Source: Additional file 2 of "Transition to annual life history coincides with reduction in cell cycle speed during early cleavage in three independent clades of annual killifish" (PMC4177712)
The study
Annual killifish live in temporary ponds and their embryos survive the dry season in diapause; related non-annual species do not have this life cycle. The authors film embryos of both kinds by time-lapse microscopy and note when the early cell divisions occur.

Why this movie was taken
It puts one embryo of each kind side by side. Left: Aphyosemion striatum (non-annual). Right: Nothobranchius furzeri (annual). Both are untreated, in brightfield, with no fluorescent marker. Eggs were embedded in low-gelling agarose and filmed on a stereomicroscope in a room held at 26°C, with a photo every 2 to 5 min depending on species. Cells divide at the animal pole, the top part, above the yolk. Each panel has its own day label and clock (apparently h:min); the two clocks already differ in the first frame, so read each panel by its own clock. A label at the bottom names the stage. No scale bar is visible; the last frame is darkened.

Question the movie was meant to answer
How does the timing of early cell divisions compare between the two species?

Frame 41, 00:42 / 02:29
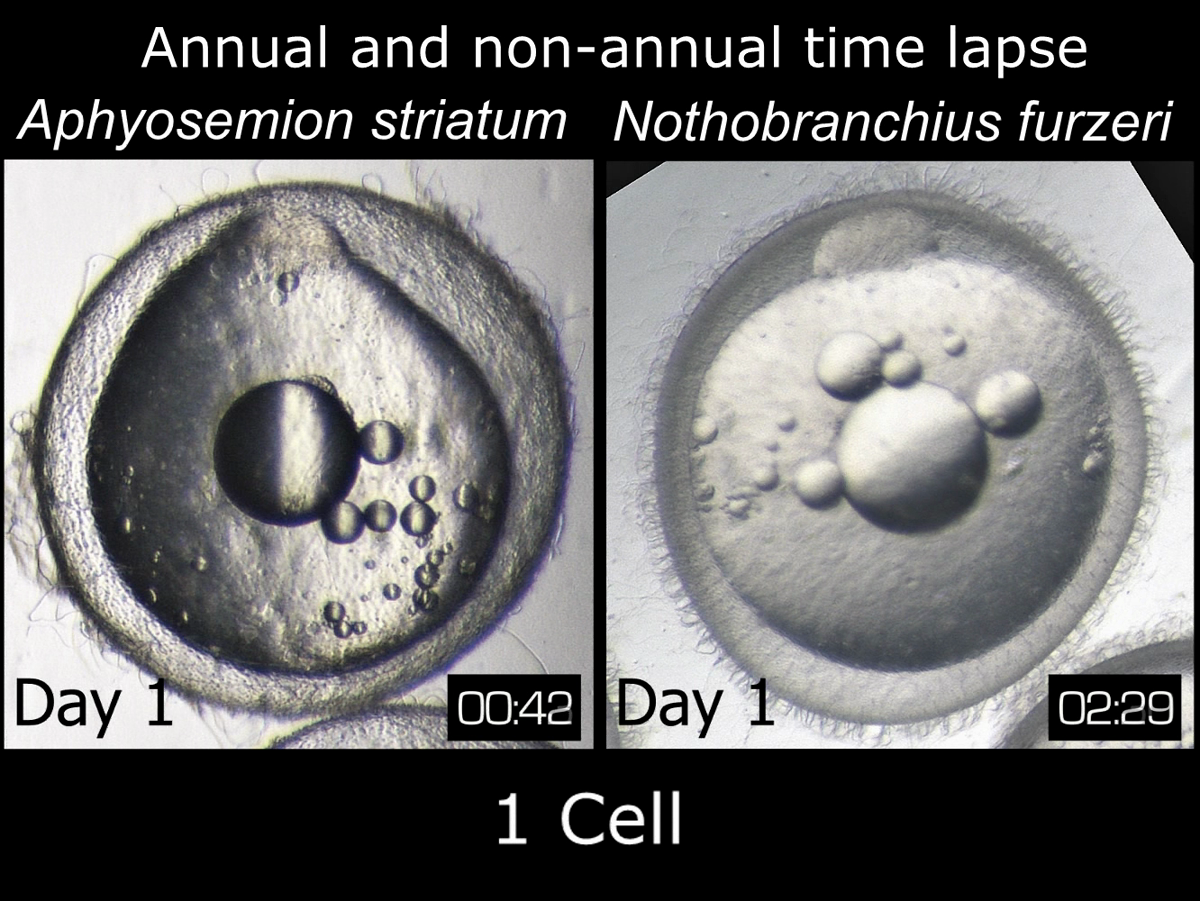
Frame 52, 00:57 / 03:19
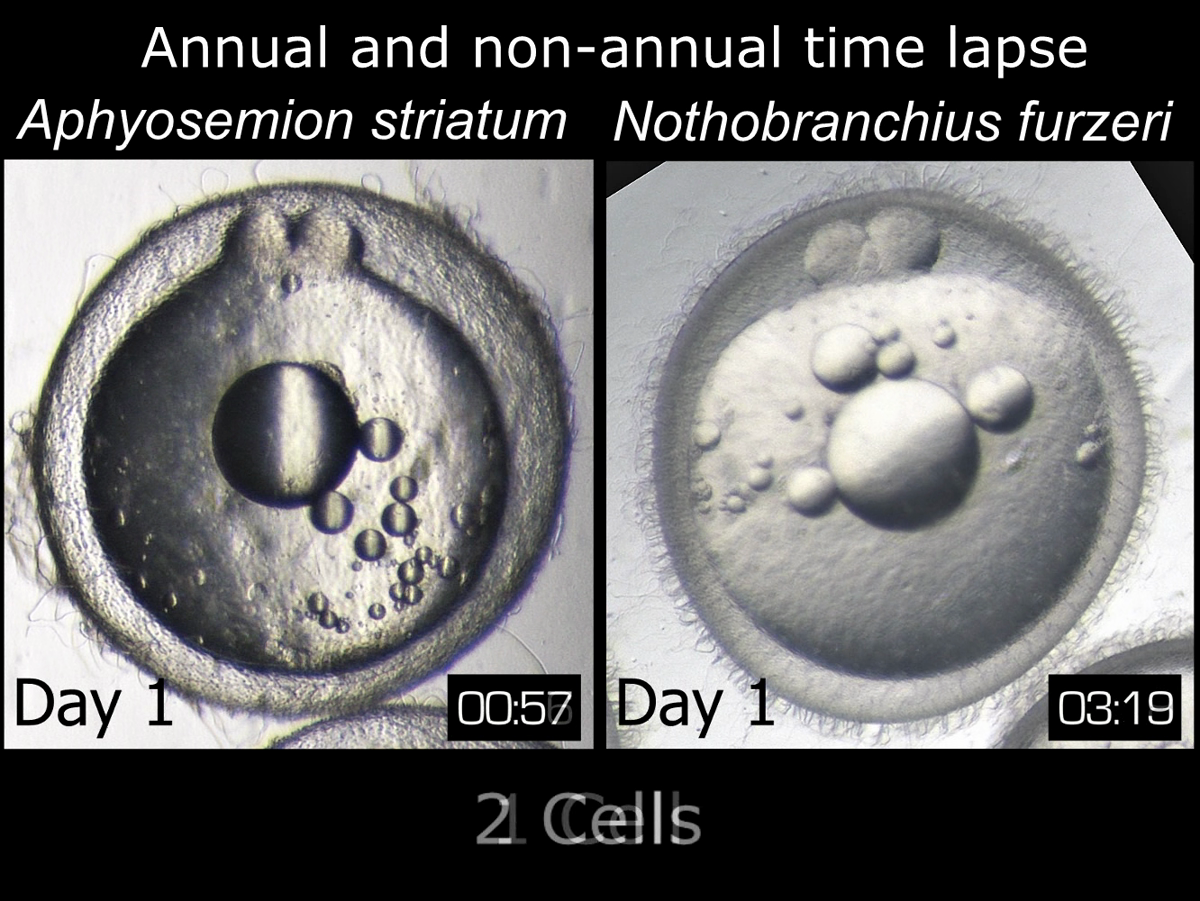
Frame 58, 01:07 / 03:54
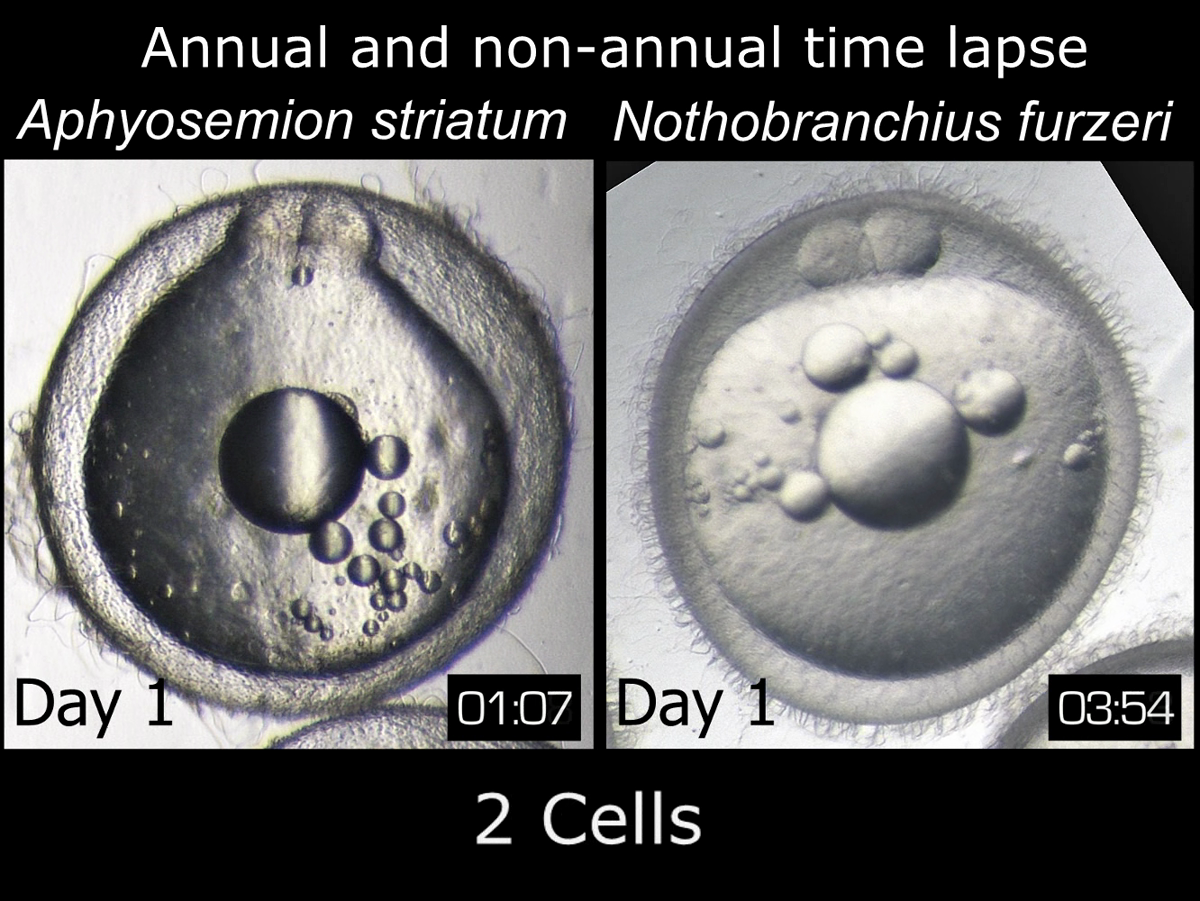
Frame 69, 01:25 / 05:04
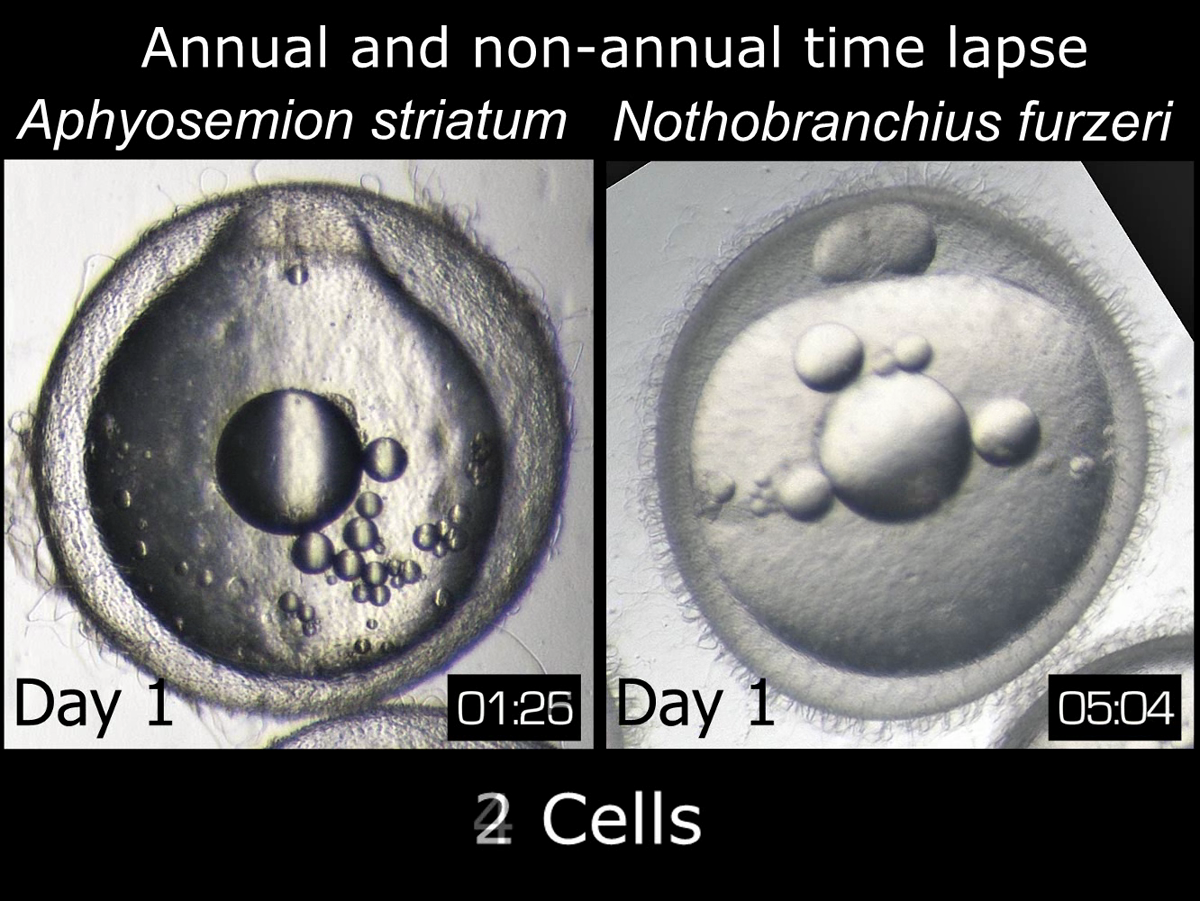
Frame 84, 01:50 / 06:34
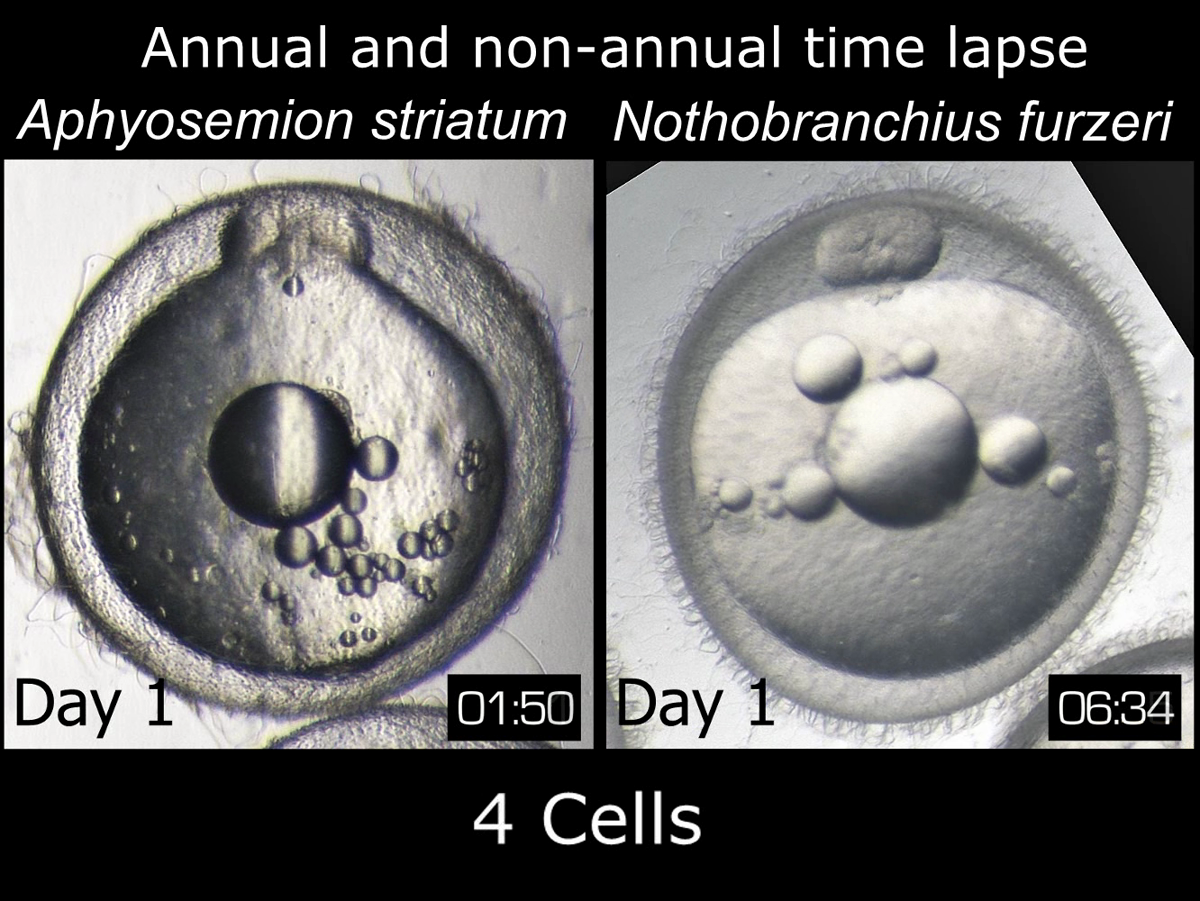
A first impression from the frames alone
A whole-egg shape rhythm of about 40 minutes continues well after the label announces asynchronous divisions. Seen: the yolk tapers beneath a smooth low cap, then rounds as the cap becomes lobed or domed. This happens about nine times, including domes near 04:54-05:02, 05:44 and 06:27. The last intervals look slightly longer (about 43-46 min). Known: amphibian egg surfaces contract and relax with the cell cycle. Inference: either most blastomeres still divide nearly in phase, or the yolk cortex keeps its own oscillator after the cells drift apart. A strong global rhythm during divisions labelled asynchronous is not explained by the background.

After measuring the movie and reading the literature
Killifish yolk beats on after "asynchronous" label
In one filmed non-annual killifish embryo, a ripple runs down the yolk from the dividing cells about every 40 minutes, and it continues more weakly for five beats after the caption calls the divisions asynchronous; why it continues is untested.

The tests that would explain this finding could not be run: there are no marked nuclei, no yolk freed of cells, and no second A. striatum time-lapse. What follows is one embryo.

That embryo does beat. With frames aligned on the chorion, the yolk edge swells and recedes nine times under a motionless shell, five of them after the 'asynchronous' label. The blastoderm's brightness, a proxy for its doming, shows 5 of 5 late beats at 40 min (R2 0.81, p=0.003), the left flank 4 of 5 (p=0.02). The shoulder trace alone is not significant late (p=0.08), and two other cap measures showed no period. The chorion shows none. Late beats are about half size on the shoulder and smaller on the left flank, so 'strong global rhythm' holds only early.

The first reader described tapering and rounding of the whole yolk. Before the label it is a travelling wave, moving away from the cap on both flanks at about 3 degrees per minute; after the label the lag is noisier. The nearest known behaviour is the surface contraction wave of starfish and amphibian eggs.

Why does it outlast the label? My best guess is that most blastomeres still cycle nearly together. The paper showed loss of synchrony only in N. furzeri, and medaka at such stages divides in ordered waves, not at random. The cap beating in step with the yolk fits. But this needs one beat per cleavage, and the paper stands against that: 28.2 min per doubling, and a second A. striatum embryo staged in steps of 20-25 min. My traces have little power at 28 min, yet removing the 40-min fit leaves a 20-25 min component, partly perhaps a harmonic, and an injected 28-min signal was missed in 2 of 3 late traces. I therefore do not claim that the published rate is wrong. A yolk clock separate from the cells remains possible.

Generality is unsupported. The second A. striatum embryo looks round in all four early stills. The N. furzeri panel has only a weak 83-91 min beat, significant in one of four windows and without travel; S1 is that same embryo. S3 shows one or two bulk pulses after asynchrony, unquantified.

The source text passages and Figs 2-6 do not mention the rhythm, and nine searches found no teleost yolk wave. It is probably a new example of a known phenomenon. Filming several A. striatum embryos with labelled nuclei would show whether beat and cleavage match.

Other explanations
1. Beat not 1:1 with cleavage: cells divide every 20-28 min as published while the shape cycles at about 40 min (about 20%). For: published staging in two A. striatum embryos and the 20-25 min residual. Against: raw traces have little power at 28.2 min (R2 0.13 or less), and the 20-21 min part is what a harmonic of 40 min would give. The test is not clean: an injected half-amplitude 28.2-min signal was recovered near 27-29 min in 4 of 6 traces and missed in 2 of 3 post-label traces.
2. Yolk/cortex oscillator independent of the cells (about 15%). For: the wave crosses cell-free yolk. Against: the cap beats in step and outlasts the left-flank signal. Brightfield cannot separate them.
3. Temperature, focus, stage cycling or rocking (about 4%). Against: chorion position and brightness do not cycle; early motion travels on both flanks. Room temperature was not recorded in the movie.
4. Splice or frame blending (about 1%): jumps are single-frame and not periodic.

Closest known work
Nearest opened: PMC5636809, starfish surface contraction waves set by a cdk1 gradient and myosin, reviewing amphibian waves and citing Hara 1980 for a cytoplasmic clock. Same: axis-aligned travelling shape wave tied to the cell cycle. Differs: whole oocytes/eggs, meiosis in starfish; molecules shown there, none here.
PMC3131289 (passages opened): medaka divisions lose strict synchrony at cleavage 5 and continue metasynchronously. Same: order after 'asynchrony'. Differs: nuclei, not yolk shape.
PMC4650301 (passages opened): zebrafish lipid-droplet states, actomyosin-linked, weakly coupled to cleavage. Differs: droplets in the blastodisc.
PMC4177712 (source): no shape rhythm.
Left as new: the wave over a killifish yolk, its 40-min period and its persistence, in one embryo. Nine searches returned no teleost yolk wave by title or opening; old fish embryology is poorly covered.

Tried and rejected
First registration returned nothing, redone in a check. Frame differencing was ambiguous, with two motion peaks per cycle. Cap texture and SD showed no significant period. Blastomere counting in side view was inconclusive. The edge tracker locked on chorion texture at 0 deg and parts of 130-150 deg. An N. furzeri travelling wave was not found. I withdrew the earlier claim that the published 28-min doubling time is too short: a second embryo in Fig. 4 supports fast staging and a 20-25 min residual is present.

